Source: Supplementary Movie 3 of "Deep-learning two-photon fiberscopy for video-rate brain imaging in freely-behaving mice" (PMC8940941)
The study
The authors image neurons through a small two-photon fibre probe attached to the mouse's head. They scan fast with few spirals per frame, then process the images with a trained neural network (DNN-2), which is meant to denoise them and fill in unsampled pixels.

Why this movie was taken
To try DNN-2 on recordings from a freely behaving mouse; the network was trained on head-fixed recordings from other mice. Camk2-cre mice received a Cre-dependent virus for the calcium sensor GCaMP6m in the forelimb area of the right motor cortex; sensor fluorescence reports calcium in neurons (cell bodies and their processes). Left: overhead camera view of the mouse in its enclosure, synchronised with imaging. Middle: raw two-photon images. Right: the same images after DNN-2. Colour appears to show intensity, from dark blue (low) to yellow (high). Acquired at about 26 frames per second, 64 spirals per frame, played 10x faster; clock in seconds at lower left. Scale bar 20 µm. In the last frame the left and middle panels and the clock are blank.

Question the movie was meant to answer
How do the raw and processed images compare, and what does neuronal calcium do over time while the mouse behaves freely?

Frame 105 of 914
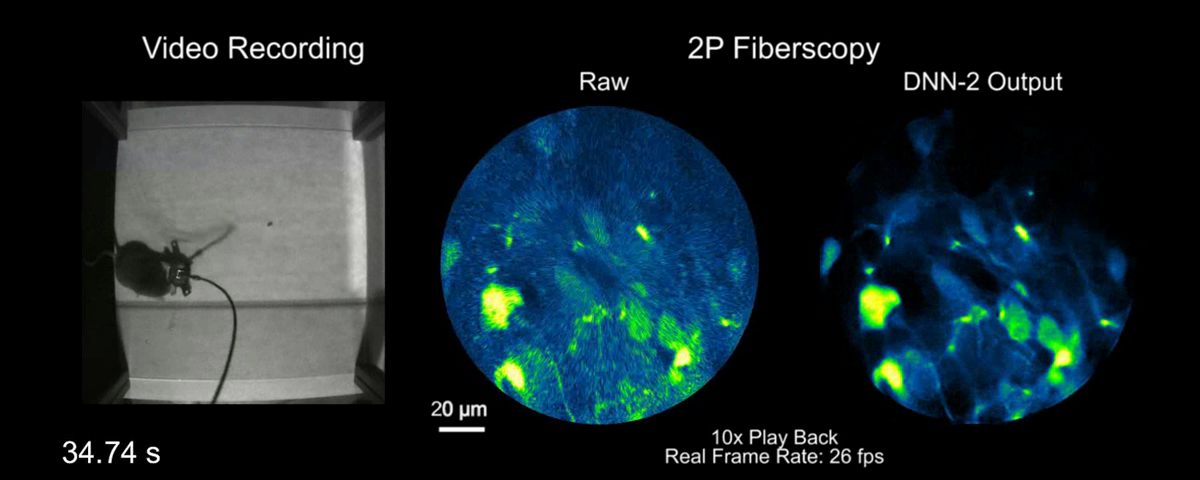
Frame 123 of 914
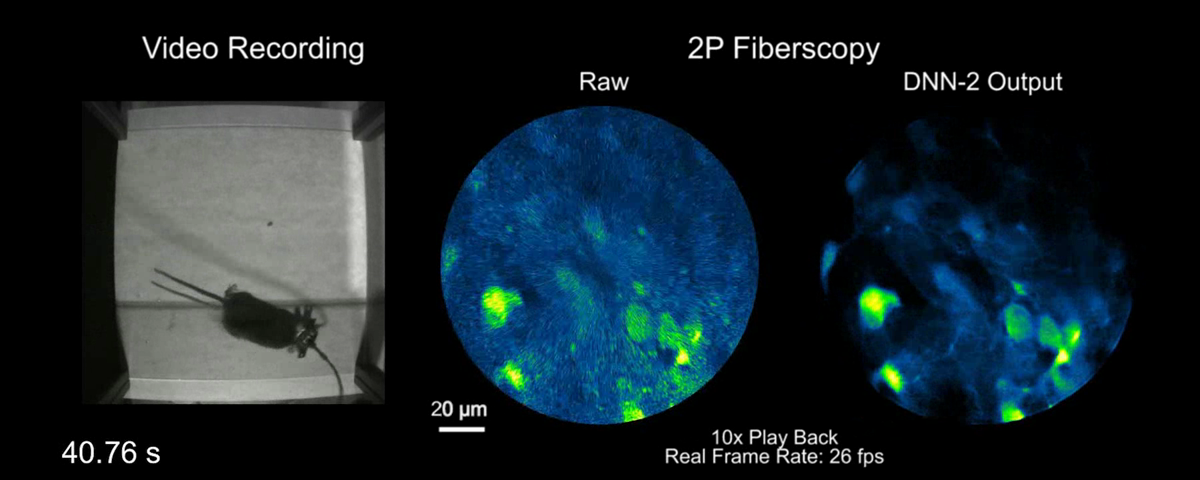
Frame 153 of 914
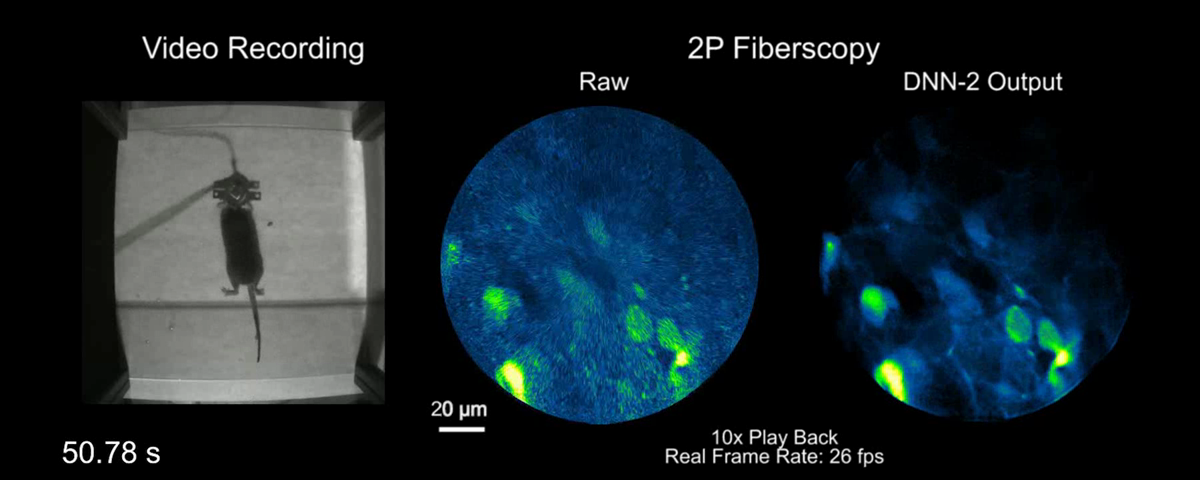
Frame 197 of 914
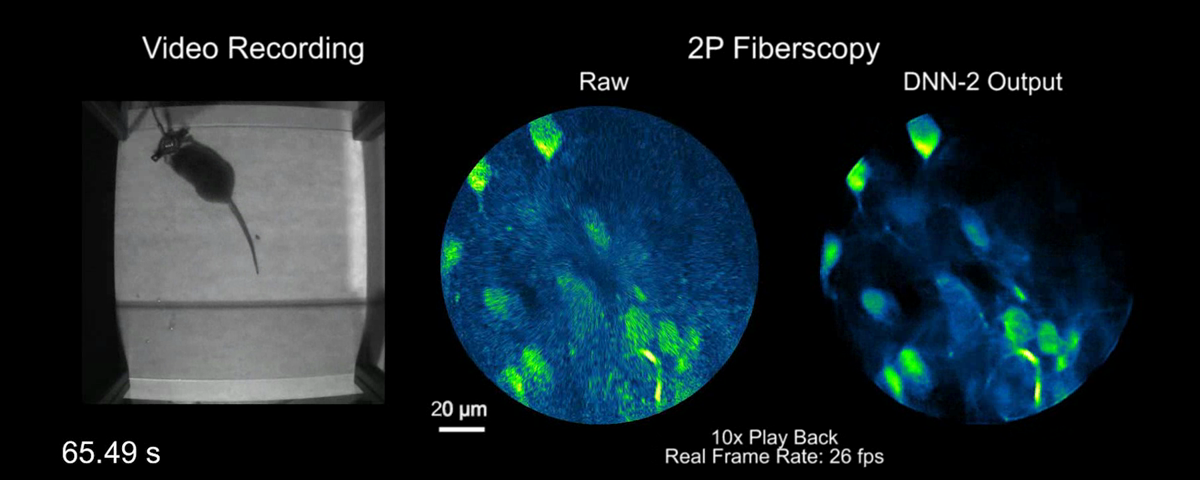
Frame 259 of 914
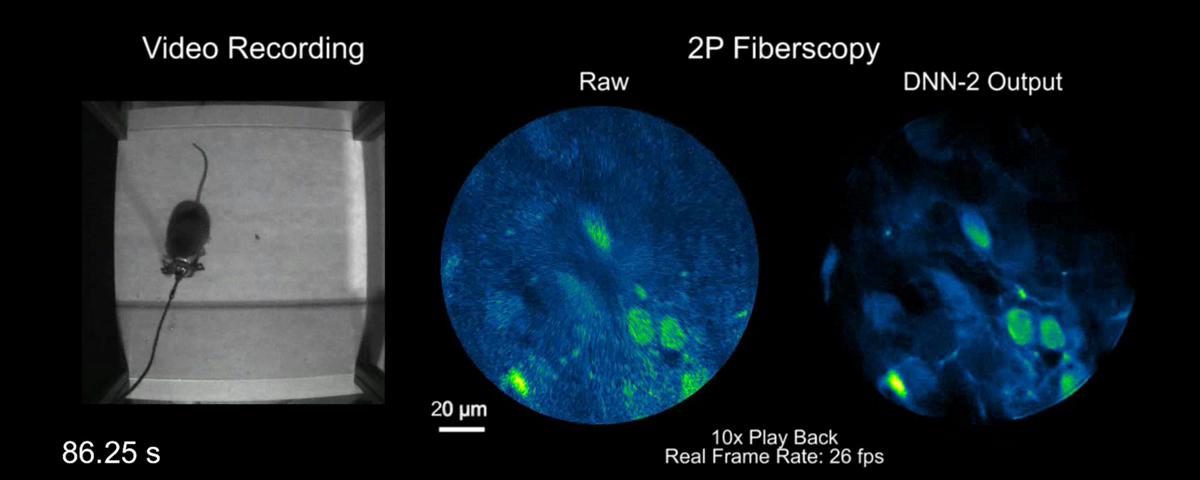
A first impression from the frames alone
A round, nucleus-sized core keeps its signal after the lobed outline of the cell has faded. Seen: at 26 s and again at 174 to 183 s the whole lobed soma is bright. As it fades (about 51 to 52 s, and 189 to 191 s) the signal contracts to a smooth round core inside a dimmer outline. Established: nuclear calcium can lag cytoplasmic calcium, and sensor inside the nucleus decays more slowly. Inference: this is the decay-side counterpart of the rim-first onset in the first oval soma, now in a second cell. The many-second somatic fades that the notes read as tapering firing could be partly nuclear calcium being cleared. A display threshold on a thick cell body could also make a bright centre shrink.

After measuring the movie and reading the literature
Nucleus-like core stays lit after neuron body fades
After bursts of activity, a round, nucleus-sized centre of one mouse neuron ended brighter than the rest of the cell body in 6 of 6 bursts because its calcium-sensor signal fades more slowly, and 5 of 6 neurons checked in two other movies do the same.

What cannot be tested comes first. There is no nuclear stain, no nucleus-excluded sensor and no depth stack, so calling the core a nucleus is an inference. Whether calcium itself leaves slowly or the sensor releases it slowly cannot be told. A simple test also failed: the core is not a lagged copy of the rim.

The observation is real. A lobed neuron at the left of the field lights up as a whole in each burst. As it fades, a round core about 9.4 µm across remains in a cell of about 18.7 µm. The core ends brighter than the lower body in 6 of 6 bursts, and in 2 of 6 it began dimmer. Measured below colour saturation and after drift correction, it decays 1.7 to 3.3 times more slowly than the lower body in 5 of 5 bursts fitted. A simulated clipped display changes the delay but not the decay constant. The effect is in raw frames.

Some measurements went the other way. Before drift correction, half-times were mixed and in one raw burst the core fell faster. After correction, the thin rim beside the core was nearly as slow as the core in the first burst. Blur may cause that, or cell geometry may contribute.

Two further tests favour one cell with a slow centre. Core and body share 7 of 7 onsets at two thresholds; at a third, 1 of 8 is core-only. All seven neighbouring spots show onsets of their own. In five cells of the other movies, a dim hole at onset coincides with the late bright core of another burst in 8 of 9 comparisons; one is opposite. In those movies, 14 of 15 test bursts end with a brighter core, and the core-to-rim ratio rises in 13 of 15; 5 of 6 cells support the pattern. I put nuclear-region signal at about 80%.

A rim-first onset is not shown in this neuron: core and body rise together at 0.67 s sampling. The idea that long fades are partly nuclear is plausible for this cell only.

The paper averages each soma. Its Fig. 4b/c, box III, appears to show this cell with a bright core and dim outline, uncommented. Supplementary Fig. 6b shows a ring that becomes a filled blob in another field. Supplementary Figs 5 and 7 add no timing within a soma.

The nearest work opened reports nucleus-filled GCaMP6m neurons with slow signals in mouse cortex, comparing cells. Slow nuclear decline within a cell is known in heart; free crossing of calcium in cultured neurons is contrary evidence. What remains new is the within-soma contrast in these few cells: a new case of a known kind.

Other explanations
1. A second cell or process overlapping the lobed cell. About 7%. For: core is off-centre; one core-only step at fr 483 at one of three thresholds; core raised at fr 1-40 without the body, which may be the tail of a burst before the recording. Against: otherwise all core onsets are shared, while every neighbour tested shows steps of its own.
2. Faster clearance in lobes and dendrite bases, no role for the nucleus. About 8%. For: the rim next to the core is slow in event 1; lobe and lower body taper into processes. Against: late core lies on the onset hole in 8 of 9 comparisons in other cells.
3. Display threshold on a thick centre. About 2%. For: early clipping. Against: simulated clipping leaves the decay constant at 7.0 s whatever the core gain; brightness order reverses in 2 of 6 bursts.
4. Drift or defocus. About 2%. For: drift up to 6 px; uncorrected half-times are mixed. Against: corrected maps agree and head-fixed movies repeat it.
5. Network invention. Under 1%: present in raw frames.

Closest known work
Nearest opened: PMC9699699. GCaMP6m in mouse cortex in vivo: nucleus-filled neurons appear within 4-6 weeks and increase; later GCaMP6m transients are wider with slower on/off rates. Same sensor, tissue and slow nuclear-filled signal. Differs: compares groups of cells; no core-versus-rim decay inside one soma in the passages read.
PMC4405540 (opened): in cardiomyocytes nuclear transients rise and decline more slowly than cytoplasmic ones. Same within-cell contrast; different cell.
PMC1950097 (opened): contrary evidence; in cultured hippocampal neurons uncaged calcium crosses the nuclear border with no measurable delay and the same decay.
PMC5904127 (opened): nuclear GCaMP accumulation and harm; no such decay comparison in the passages read.
PMC2262942 (opened): no match for nuclei.
PMC3777791 (GCaMP6, not in the open collection): unread; recalled only.
Left as new: the within-soma contrast in a freely moving mouse (one cell in detail) and in five head-fixed cells.

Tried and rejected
Uncorrected regions blurred core and rim in later bursts and gave mixed half-times, some against the reading; local registration was then used. Half-times from clipped peaks were not relied on. The lag model failed. The automatic survey gave a slower centre in 24 of 24 regions in the main movie, 24 of 24 in Movie 2 and 14 of 24 in Movie 1, with 10 ties; these include repeats and fragments and are biased by cell edges and clipping, so they are not counted as proof. Six cells were then checked by brightness; one, Movie 1 (76,170), does not support a rising core-to-rim ratio, though its hole overlap is 0.65. The earlier claim that brief bursts show less is withdrawn.

